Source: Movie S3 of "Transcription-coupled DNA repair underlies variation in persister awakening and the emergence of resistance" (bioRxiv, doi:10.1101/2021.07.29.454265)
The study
The authors treat stationary-phase E. coli BW25113 and DNA-repair deletion mutants with the fluoroquinolone ofloxacin (5 µg/mL, 5 h), wash the drug away, and follow single cells on fresh medium. Persisters are the rare cells that survive treatment and can found a new population.

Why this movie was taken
The text cites Movies S3-S4 together for the single-cell recovery of mutants affecting transcription-coupled repair (Δmfd ΔuvrD, Δmfd and ΔgreA). The caption gives only the movie number, so which of these strains is shown is unsure. Single panel, phase contrast, 100x objective, no fluorescent marker; cells appear dark on a grey background. Washed cells lie on an LB agar pad without added antibiotic. Images about every 15 min, 79 frames; the printed clock (top right) runs from 0.875 to 1176.85 min. No scale bar is visible.

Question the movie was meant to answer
What does each cell do in fresh medium after the antibiotic is removed, when does any change begin, and how much do cells differ from one another?

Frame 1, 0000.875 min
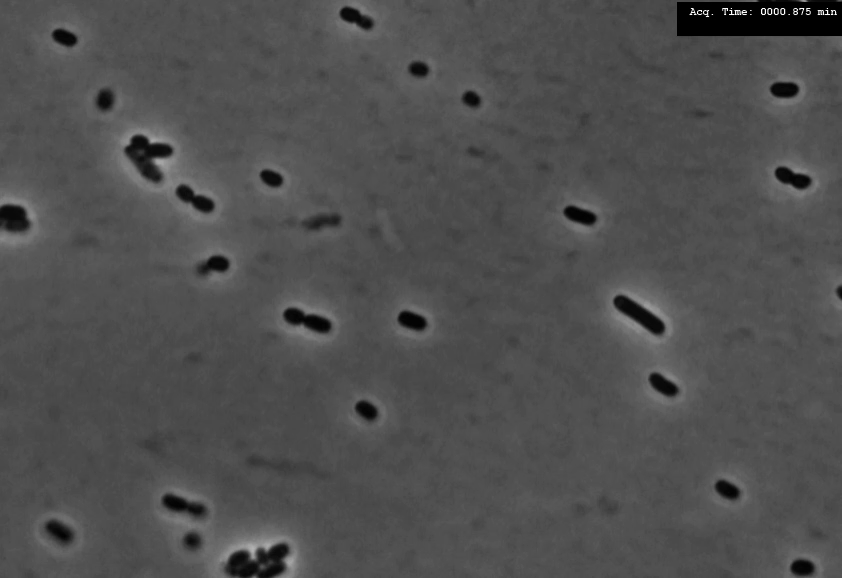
These are stationary-phase *E. coli* just moved from ofloxacin onto drug-free LB agar, each cell a separate trial of whether its chromosome can be repaired. Ofloxacin traps gyrase and topoisomerase IV on cleaved DNA. In starved cells, with little replication, much of that damage may become lethal only when nutrients restart replication and transcription. In other work, broken DNA activates RecA and the SOS response, whose inhibitor SulA blocks FtsZ rings, so cells lengthen without dividing while repair proceeds. The mutant here is one of three: Mfd removes stalled RNA polymerase and recruits excision repair, UvrD can backtrack polymerase and also acts in excision repair, and GreA rescues backtracked polymerase. The test is whether a cell lacking such a factor can resume growth, and then divide.

For now the population still has its starved form. Most cells are short, plump, phase-dark rods, alone or as constricted pairs that probably stopped late in division or have not yet separated. One rod is already about twice as long as most. Dense, intact cytoplasm shows that the drug has not lysed most cells, but cannot distinguish persisters from doomed cells. One pale, uneven body may be a dead cell or one lying out of focus.

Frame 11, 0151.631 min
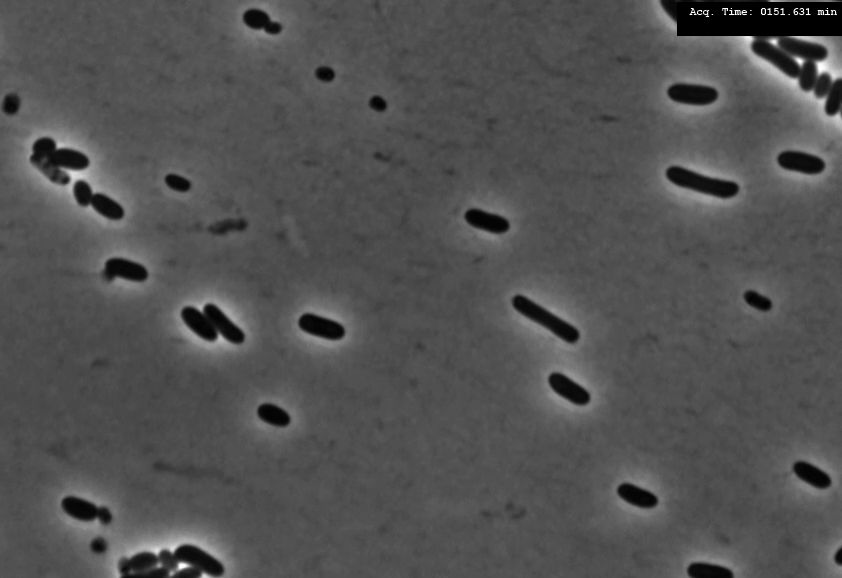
Many cells have left starvation and resumed making cytoplasm and wall, but they grow without dividing. Most dense rods are about a third to two-thirds longer. Lengthening is slight through the first 45 min and clear by about 75 to 120 min, a lag probably spent rebuilding ribosomes and metabolism. Even the fastest cells only about double in 150 min, far slower than healthy *E. coli* on LB, and no new septum is seen. SOS and SulA blocking FtsZ would explain this, though slow exit from starvation could contribute.

The constricted "pairs" now prove to be different things. One loses its waist early and becomes a single smooth filament, so its septum was still open and division was probably abandoned. In another, two already separate daughters slide alongside each other as both lengthen. In others, one partner grows while its sister stays small, so even sisters differ in fate. Several small cells have not grown, and one clustered cell has turned patchy, probably degenerating. Elongation shows active metabolism, not yet successful repair.

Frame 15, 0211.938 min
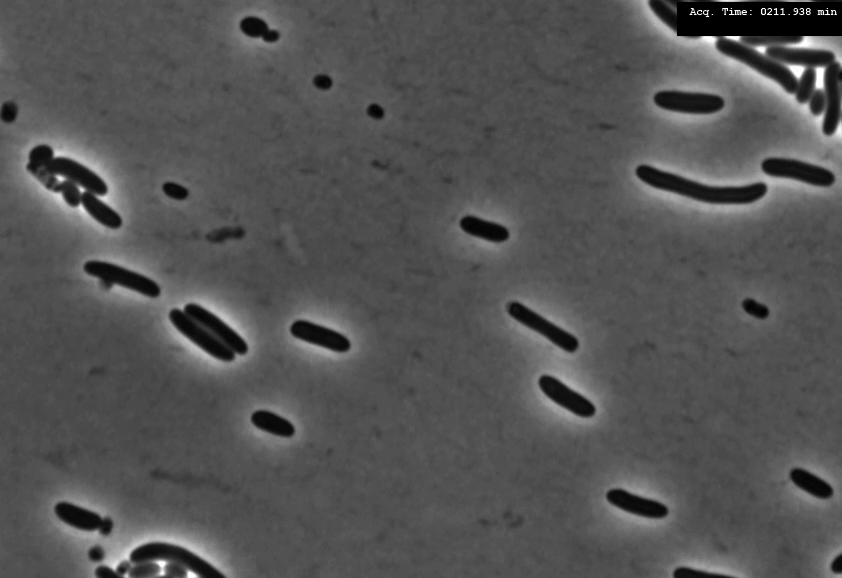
The growing cells have moved past a slow start into faster filamentation, still without visible division. The longest filament nearly doubles in this hour, adding about 15-20% per interval, so its growth is roughly proportional to its length. That fits new wall inserted along an undivided cylinder, with ribosomes and envelope synthesis working well. The earlier slow average therefore included a lag, not just impaired growth. No dividing waist appears even in this filament, strengthening the case for a division block, probably SOS-driven; slow waking alone no longer explains it.

Cells are diverging. Many add a third to a half of their length, and the shorter of the side-by-side daughters catches up with its sister. Yet one already long, thin rod barely lengthens, so length alone does not predict growth. Several small cells stay arrested, dormant or dead. In the lower cluster, one filament bows around neighbours that remain small and pale, while the patchy cell still shows no recovery. None has yet proved itself a persister.

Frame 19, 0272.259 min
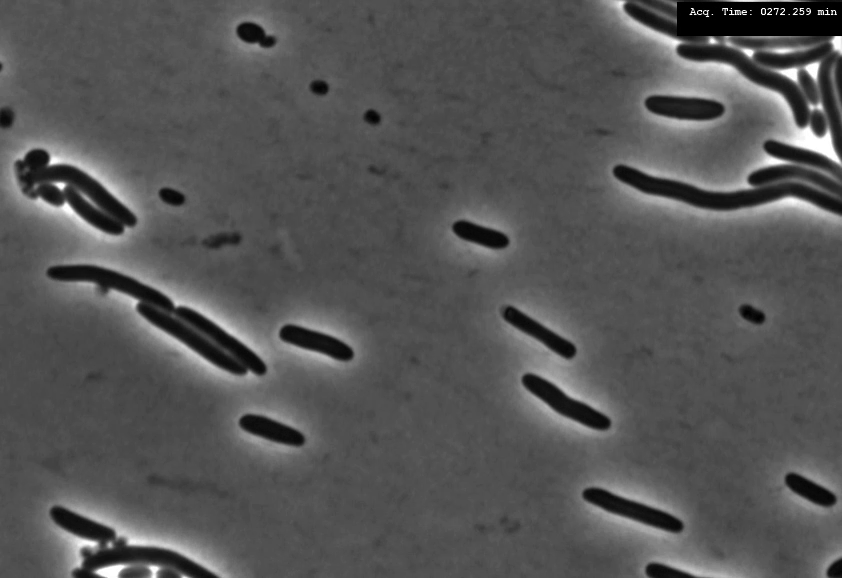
Filamentation is still accelerating in the active cells, and a second kind of failure has appeared: growth that starts, then stalls. The leading filament lengthens by at least three-quarters and leaves the field. The side-by-side daughters and several isolated rods add about 45-70%, yet none shows a clear septum. Biosynthesis is therefore strong while division stays blocked, which still fits SOS-driven inhibition, although no reporter tests it.

The broad rod above the leading filament lengthens until about 242 min, then nearly stops, and its interior looks slightly paler. It has probably lost biosynthetic capacity, perhaps from unrepaired breaks or failed transcription, but a pause is possible. Waking evidently does not commit a cell to recovery. Other rods gain only 15-25%, the long thin one barely grows, and the small cells stay arrested.

Where filaments meet, they slide and buckle into waves, probably because growth along their length pushes against neighbours and the pad.

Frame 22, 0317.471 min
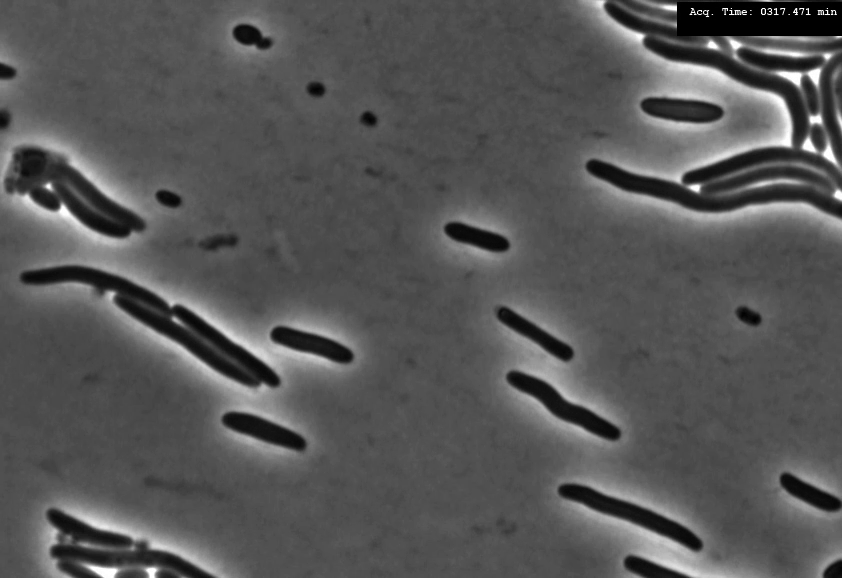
Active cells keep filamenting without a clear septum, while one cell in the left-hand cluster now fails outright by breaking open. Between about 302 and 317 min, dense cytoplasm there gives way to a pale, grainy patch, as expected when the envelope ruptures and contents leak out. The arched filament next to it straightens and looks fainter, so it probably burst near that pole and lost turgor, although the rounded neighbour could be the source. Collapse of a damaged envelope is plausible, as is SOS-triggered lysis by leftover prophage genes; the movie cannot tell.

Elsewhere, the fastest isolated filament adds nearly half its length in 45 min, several others 20-30%, and some only about 15%. The long thin rod is almost unchanged. The broad rod gains about 5% and its interior is now clearly paler, which favours lost cell mass over a pause.

Filaments growing in from the field's edge align along the leading filament, probably guided by contact and the pad's liquid film.

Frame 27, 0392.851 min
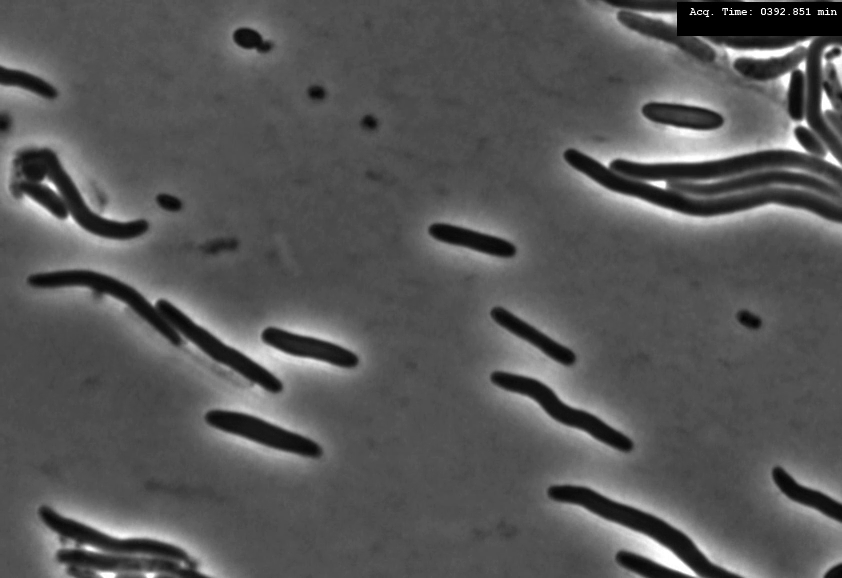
Lysis is now a common fate among the actively filamenting cells, though most still look intact, so vigorous growth is no guarantee of recovery. In the left-hand cluster, one of two parallel filaments is reduced to a faint ghost by about 332 min, which supports rupture there; its partner stays dense. A long bent filament in the crowded group vanishes in the same interval, and one of the side-by-side filaments bursts between 348 and 363 min. Each goes from dense to empty within one 15-min interval, as if the envelope failed suddenly. Touching neighbours survive, so timing is probably set inside each cell. By 378 min other crowded filaments turn pale and uneven, probably dying too.

Intact cells still show no septum, and several are slowing: isolated rods add only about 15-40% in 75 min, perhaps because unrepaired DNA or faulty transcription limits synthesis. The long thin rod gains about 10% and has lengthened least of the growing isolated rods. The pale broad rod has stopped growing yet keeps its outline; a faint bulge at its flank from about 363 min hints that its envelope is weakening too.

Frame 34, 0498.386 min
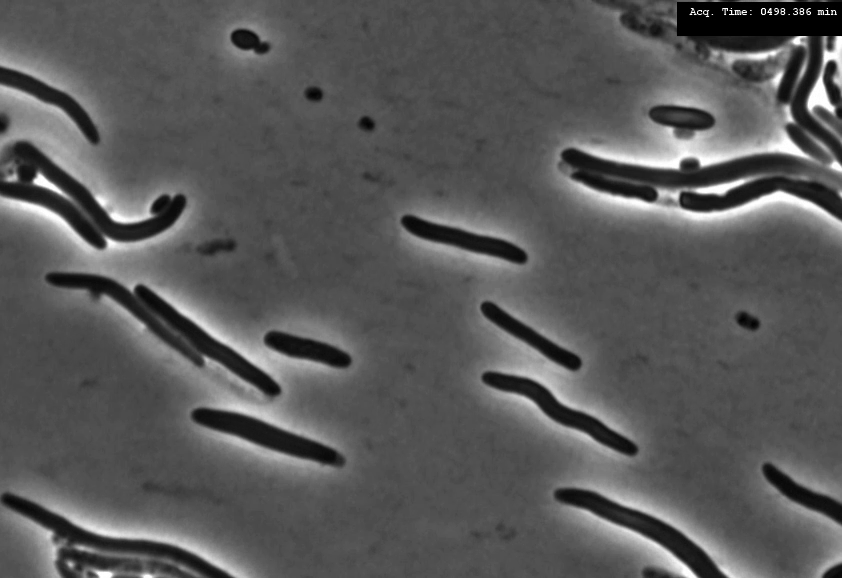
Survivors of the lysis wave keep filamenting, while more damaged cells fail as their envelopes lose integrity. In the bundle of leading filaments, the middle one disappears between 423 and 438 min, leaving only a faint trace, probably by bursting. Between 468 and 483 min the lower one changes from a continuous dense cylinder into two shrunken, uneven pieces joined by a pale sleeve. This is not division: no waist preceded the gap, and its cytoplasm also withdraws from the pole, so the envelope probably failed and the contents collapsed. The filament beside it stays dense and advances.

The pale broad rod spills a pale outgrowth from its flank by 408 min and shortens by about a fifth, probably through leakage. A dense body nearby stays put while the filament slides past, so it may be a shed fragment. Another short rod shrinks about 10% and turns grainy, and the pale crowded filaments become ghosts.

Elsewhere growth spans roughly 10-45% in 105 min, with the long thin rod, at just over 20%, now growing faster than before. A small rod in the left-hand cluster lengthens strongly. No cell has visibly divided.

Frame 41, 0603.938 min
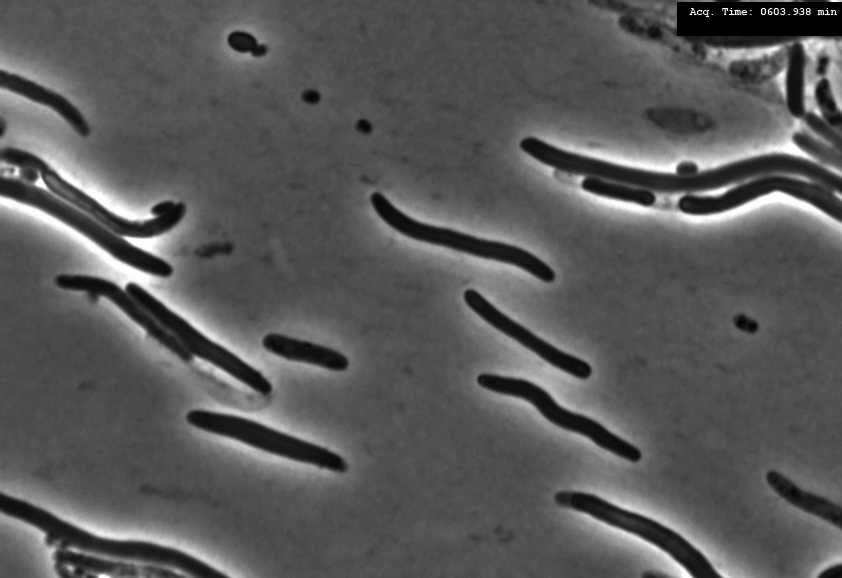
Long after waking, the population is still being sorted: a few filaments keep building cell mass while others stall or lose their contents, and none shows a clear septum. The isolated rod nearest the field's centre lengthens by about two-thirds and the long thin rod below it by about 30%, so division still lags behind biosynthesis. The thin rod, almost idle early on, is gaining speed, while the wavy filament and a broad isolated rod, both early fast growers, now gain only about 5%, probably as synthesis fails.

Between 574 and 589 min the hooked filament in the left-hand cluster abruptly pales along its middle while its bent end and outline stay dark, so cytoplasm has either leaked out or shrunk back; its touching partner stays dense and advances. The pale broad rod becomes a ghost in the same interval, more than five hours after stalling; its envelope had apparently held much of its contents despite the earlier leak.

Other cells decline slowly. One side-by-side filament shortens by about 10%, another filament turns grainy, and a third now has a pale pole, perhaps where cytoplasm is pulling back from the wall.

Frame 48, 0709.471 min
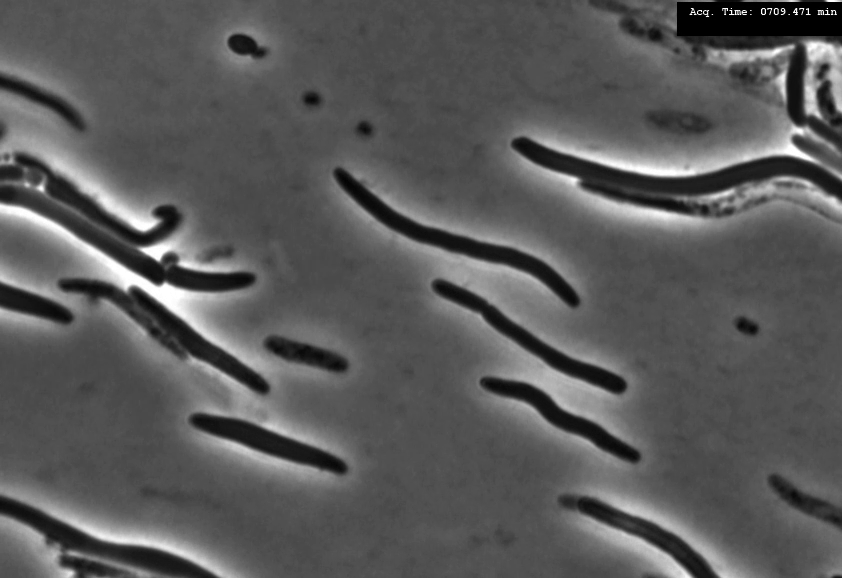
The division block has finally lifted in at least one cell. The dense filament of the left-hand cluster keeps advancing, then between 664 and 679 min two close septa appear near its leading end. They cut off a dense daughter and a tiny body that is pushed aside by 709 min, probably a minicell lacking DNA. All the pieces stay dense, which argues against breakage. In other work, SulA is degraded once SOS subsides, letting FtsZ rings form, often near filament ends; that probably applies here. This is the best persister candidate, but its daughters must still multiply.

The long thin rod, the slowest of the growing isolated rods for its first six hours, now grows by about half, its fastest interval yet, and shows an off-centre notch from 694 min, perhaps another septum. A late, accelerating start may have given repair more time, though nothing here reports DNA. Its neighbour adds about 40% without a notch, while the wavy filament and broad rod stay stalled.

The hooked filament looks dense again by 619 min, so its cytoplasm had probably shrunk and re-expanded, though it later turns ragged. The broken leading filament's gap closes at the same time, but as its longer piece pales and turns grainy, which suggests leakage rather than repair; only its tip stays dense.

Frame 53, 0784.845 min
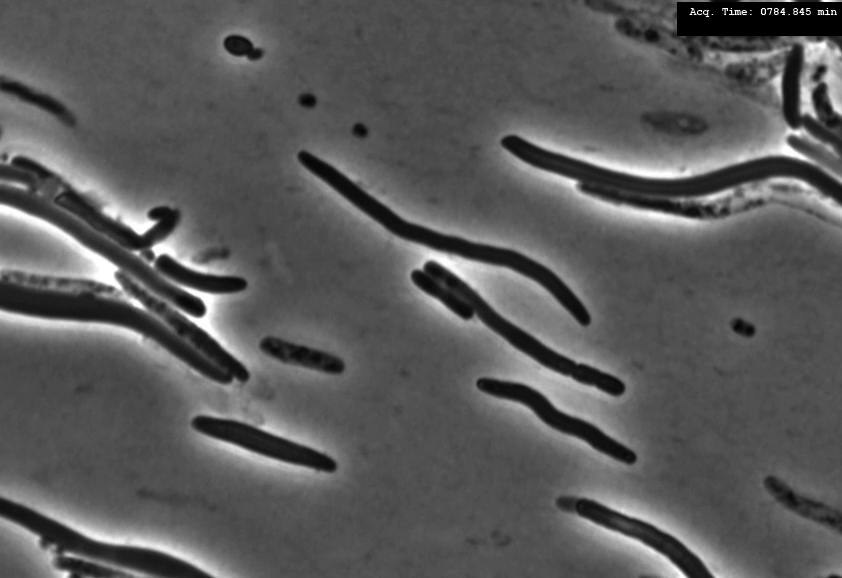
Division has resumed in a second lineage, so recovery is no longer confined to one cell. The off-centre notch was a real septum: between 755 and 770 min the long thin rod, now a filament, separates there, and the longer product grows past its short sister. A second waist near the opposite end appears by about 740 min and deepens. Together the two products exceed the length at 709 min by about a third, so synthesis continues. This cell started as the longest rod and lengthened least early on, so rapid early growth did not mark the cell that would divide here. In other recovering *E. coli* filaments, Min oscillations place septa near the ends; release from SulA probably permits that here.

Division does not guarantee recovery: the earlier short daughter in the left-hand cluster stays dense but barely lengthens, while the remaining filament slides past it. Perhaps it inherited an incomplete or damaged chromosome.

Another filament, already wide, advances from the edge, while both of the older filaments it slides along turn grainy, one by about 724 min and the other by 785 min, probably losing cytoplasm. The central filament gains about 20% without a clear septum; the wavy one is unchanged, and the broad rod shortens about 10%.

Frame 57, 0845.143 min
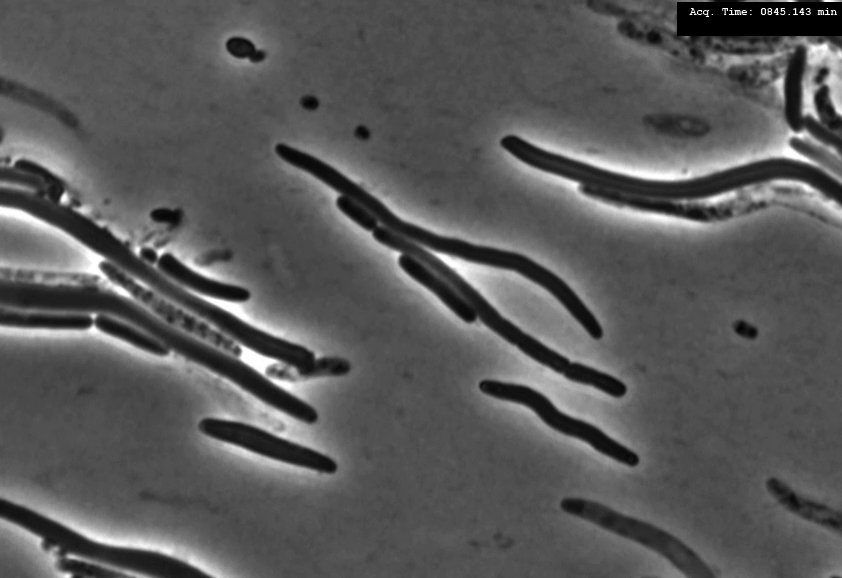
Recovery in the second lineage has become repeated division, the strongest sign yet of restored chromosome segregation and septation. The longer product cuts off a short daughter near its upper end by 830 min, while the waist near its other end deepens and looks closed. The lineage adds about 40% in total length in an hour, and the first short sister grows by roughly a quarter, so unlike the stalled daughter in the left-hand cluster, it remains biosynthetically active. Short dense rods also slide in end to end beneath the left-hand filaments, probably from a dividing lineage outside the field.

Damage is still killing others. Between 815 and 830 min the hooked filament breaks apart, the edge filament pales, and the one with the pale pole turns pale throughout as its gap disappears, probably because its membrane barrier failed. Growing filaments push on, one displacing and breaking a grainy rod. The central filament gains only about 10% without a septum.

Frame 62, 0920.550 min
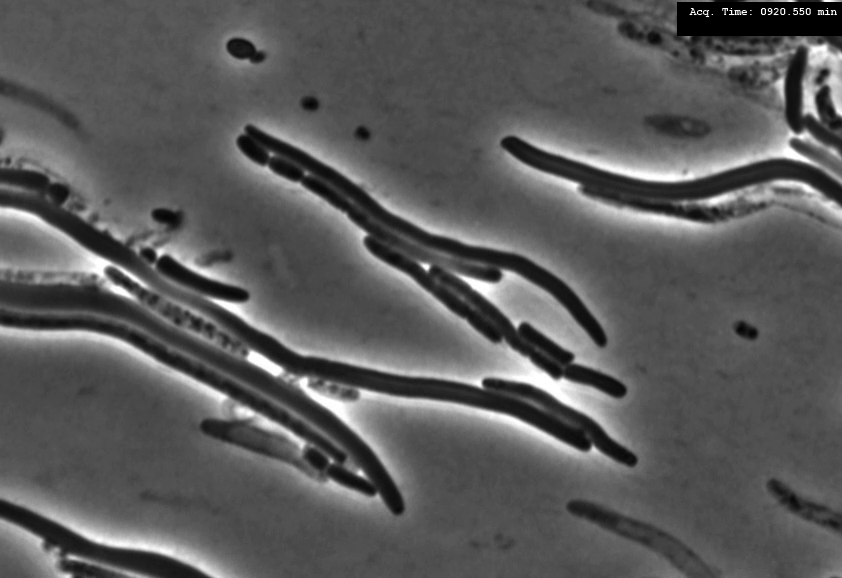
Recovery in the second lineage has become sustained proliferation: at least four cells at 845 min become about seven, with septation now outpacing elongation. Its long middle cell splits between about 890 and 905 min, and the halves slide past each other. Another short daughter is cut off near the lower end and pushed alongside, while two short cells now lead the upper end. The first short sister lengthens by roughly three-quarters, so it recovered only after a delay. Large filaments probably held several chromosomes, letting repeated division yield viable, shorter cells; no DNA marker tests this.

Growth alone still does not ensure division. The upper left-hand filament pushes rapidly across the field without a visible septum, and the central one gains about 10%. The wavy filament stays stalled. Beneath the left-hand filaments, a short rod appears to cut off a tiny body by 905 min, perhaps a minicell.

The broad rod pales by 860 min and becomes a leaking ghost, ending its long stall in death.

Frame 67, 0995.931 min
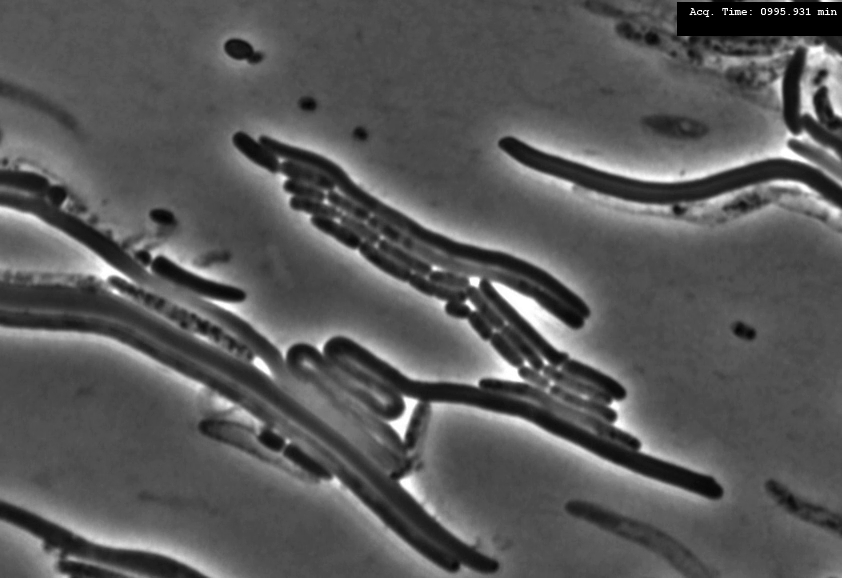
The second lineage is now founding a microcolony: about seven cells become roughly twenty, as its long rods break up into rows of short, dense cells that slide past one another and pack side by side. Division is clearing the filaments' stored length faster than they elongate, the best evidence yet of restored segregation. One long product remains beside the central filament.

The upper left-hand filament still builds mass without visible septa. Its tip advances until about 965 min, then halts; the shaft buckles by 950 min and folds into stacked hairpins by 980 min. New length probably arrives faster than friction lets the tip move. The grey between the loops could be packed limbs or fading cytoplasm. Two filaments below advance together, also undivided, while the short daughter the folded filament passed stays stalled.

The wavy filament ends its long stall in death: between 920 and 935 min, as the advancing filament slides along it, its even cytoplasm breaks into dark patches within a paler outline, probably because its envelope fails. Mechanical stress could have helped, but the timing alone cannot show it. The central filament retracts at both ends between 935 and 950 min, perhaps from turgor loss.

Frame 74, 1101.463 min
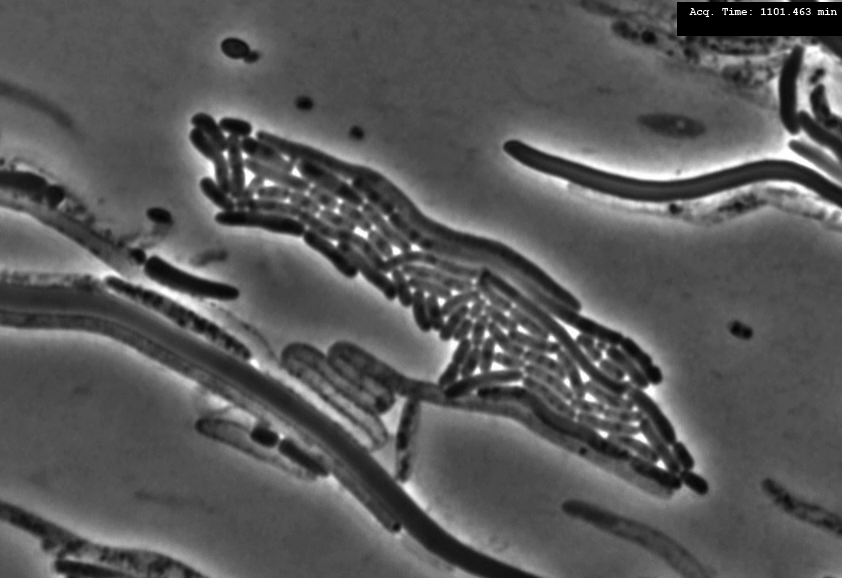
The second lineage is now multiplying as a population: about twenty cells become several times that number, so broadly two rounds of division in about 105 min, partly by cutting up stored filament length. Divisions across the colony suggest that many descendants inherited workable chromosomes. As sibling rows grow end to end, they buckle, turn crosswise and close the gap between the colony's two arms by about 1086 min. Recovery is still uneven: one rod bordering that gap lengthens by roughly half and bends without a visible septum, perhaps because SulA or DNA damage persists. The grey look of crowded interior cells is probably partly phase shading.

Large filaments outside are failing. The folded one pales from about 1026 to 1056 min; its shaft becomes a ghost, its loops empty outlines, and its tip slowly withdraws, so the grey I noted was probably early loss of cytoplasm. Of the two filaments below, one pales and retracts while its partner advances, dense. The short left-hand daughter remains stalled.

